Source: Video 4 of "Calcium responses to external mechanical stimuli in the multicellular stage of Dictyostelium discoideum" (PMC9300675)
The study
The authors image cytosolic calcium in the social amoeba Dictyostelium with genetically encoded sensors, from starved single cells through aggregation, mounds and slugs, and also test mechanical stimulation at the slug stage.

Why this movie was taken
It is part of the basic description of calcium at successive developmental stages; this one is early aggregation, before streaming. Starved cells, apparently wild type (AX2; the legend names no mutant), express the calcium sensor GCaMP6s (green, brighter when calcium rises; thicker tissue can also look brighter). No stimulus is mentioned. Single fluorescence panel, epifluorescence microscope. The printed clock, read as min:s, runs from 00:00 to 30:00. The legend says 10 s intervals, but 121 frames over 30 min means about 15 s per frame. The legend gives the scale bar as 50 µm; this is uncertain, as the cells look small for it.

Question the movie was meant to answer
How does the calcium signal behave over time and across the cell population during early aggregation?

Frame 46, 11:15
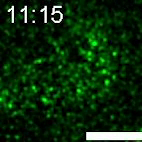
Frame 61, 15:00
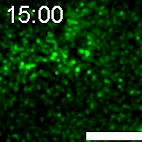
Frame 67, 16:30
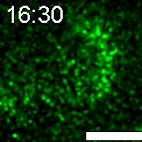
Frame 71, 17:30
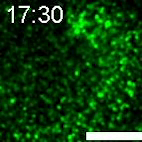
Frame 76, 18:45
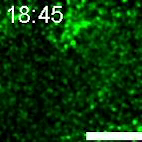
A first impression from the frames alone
Cell near the tip may raise calcium twice in each turn, with a late second rise in the wake. Seen: at nearly the same place below the dark patch, an isolated spot is bright when the arm passes (about 10:15-11:00, 15:00-16:15, 19:30-21:00 and 24:15-25:30). A bright spot appears there again when most neighbours are dim: 12:45, 17:30, 22:00-22:15 and, less clearly, 26:30. The late appearances are about four and a half to four and three-quarter minutes apart, so they follow the spiral. In one turn the spot clearly dims between the two (about 21:30), which points to two rises rather than one long one. My notes treated these as separate prolonged or brief events and missed the repeat. Established: a cell normally becomes refractory after a cAMP pulse and fires once per wave. Inference: cells beside a spiral tip may receive a second or lingering cAMP stimulus, recover faster, or release calcium again from stores. Different cells crawling through the same place, or a cell moving in focus, could look the same. The site also seems to shift slightly toward the pivot, as a chemotaxing cell would.

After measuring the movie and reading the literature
A slime-mould spot flashes twice per calcium wave
In a field of starving amoebae crossed every 4.75 minutes by a rotating calcium wave, one cell-sized spot (one cell or two touching cells, which the movie cannot separate) flashes with the wave and then flashes again, briefly, one to two minutes later, in all six turns that could be scored.

What cannot be tested comes first: the movie has no nuclear marker, no cAMP readout and no comparable second movie, so whether the spot is one cell, and why it flashes twice, stays open.

What is seen: a rotating calcium wave crosses this field of starved Dictyostelium every 4.8 minutes. One spot flashes broadly as the arm arrives, dims, and flashes again for about 30-60 seconds when most neighbours are dark. It does so in 6 of 6 scorable turns, with late flashes at frames 12, 32, 52, 70, 89 and 107, on average 4.75 minutes apart. In turns 1-4 the signal falls below half of both peaks between flashes; in turns 5-6 the dip is shallow.

Is it one place? In turns 1-3 the spot is single and round, and early and late flashes agree to about a pixel. From turn 4 the early flash begins 2-4 pixels away, is elongated or two-lobed, and ends near the late position. A dim body remains between flashes. Blind linking of wake flashes makes this the longest chain in the field; none of 1,000 displaced surrogates reached six, though 12 reached five.

Is it common? Only modestly. 55 of 782 main events are followed by a late flash in place, against 23 expected; 93% are not. The share is higher at 18-40 pixels from the pivot (26/201) than beyond (19/513), a difference not tested with its own null. Two shorter chains are individually weak.

The reader's interpretation needs trimming. Supplementary Fig. 1b gives a 500 um bar, so the spot is about 300 um from the pivot, not beside the tip, and at about 9 um per pixel two touching cells cannot be excluded. I put one cell firing twice at about 0.55 and two cells, one of them late, at about 0.35.

The cause is inferred only. Giant Dictyostelium cells with the same sensor show a biphasic response per cAMP pulse (PMC12824319), but I have no timing match. A weak trailing cAMP pulse is the main rival: the stream movie alternates broad and narrow waves, yet here no second front emerged and the population shoulder changes sign between turns. Individual cells are known to be biased to fire early or late (PMC10027319).

The source paper plots box averages, and a keyword search found no second rise. What is left as new is the six-turn repetition at one spot in a natural spiral. A tracked nuclear marker with calcium and cAMP sensors would decide it.

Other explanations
1. Two touching cells, one on time and one late (about 0.35). For: resolution, two lobes in frame 62, 2-4 px offsets at onset in turns 4-6. Against: single round spot at one position in turns 1-3; the lower lobe is lit early too in turn 4. It would still need a cell firing late in every turn; PMC10027319 reports a short-term bias of cells to fire early or late.
2. As to cause, a weak second cAMP wavelet trailing the arm (about 0.3, overlapping the above). For: late flashes lie at similar phase (73-106 degrees at this spot); alternating waves in Movie 1. Against: no second front seen; the inner-zone shoulder is weak and changes sign between turns (-0.036, +0.016, -0.023, +0.013, +0.04, +0.07).
3. Different cells crawling through (<0.05): drift is slow and the body stays visible.
4. Focus, flicker, repeated frames or chance (<0.03): flash is local, frame differences are smooth, no null chain reached six.
5. A privileged effect of the spiral tip: against, the spot is about 300 um from the pivot; for, late flashes are commoner at 18-40 px (26/201) than beyond (19/513), untested against a zone null.

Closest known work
Nearest: PMC12824319 (opened, passages): giant AX2 cells with GCaMP6s show a biphasic Ca2+ response to each cAMP pulse, the second phase linked to actin waves. Same: two Ca2+ rises per pulse, same sensor and background. Differs: blebbistatin-made giant cells at 5 s confocal; I did not obtain its delay between phases, so a timing match is untested. Left as new: six-turn repetition at one spot among normal-sized cells in a natural spiral.
PMC10027319 (opened, passages): single-cell cAMP imaging in spirals; maximum firing about once per 3-4 min, short-term bias to fire early or late. Differs: cAMP; no two-peak response in the passages read.
PMC13696953 (opened, keyword passages): GCaMP3 response to cAMP is a transient peaking at about 12 s; no biphasic response found.
PMC6345914, PMC4938087, PMC6478855: seen only as search results; cAMP waves.

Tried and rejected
Population-wide second wave: a shoulder in the phase-averaged inner zone changes sign between turns, not claimed. Excess of spot events after vs before the crest (132 vs 35) may reflect the slower fall of the main wave. Very near the pivot phase is distorted, so the test was repeated without that zone: 20 recurrences vs 9.1 expected, P=0.002. Movie 1's alternating waves not counted as a repeat. High-pass variation in Movies 2 and 7 was similar (0.075 vs 0.058), so this measure does not separate wild type from iplA- and is no control. Detection thresholds were set once, after the index spot had been seen; no sweep was made. Movies 5, 6 and 8 not opened.

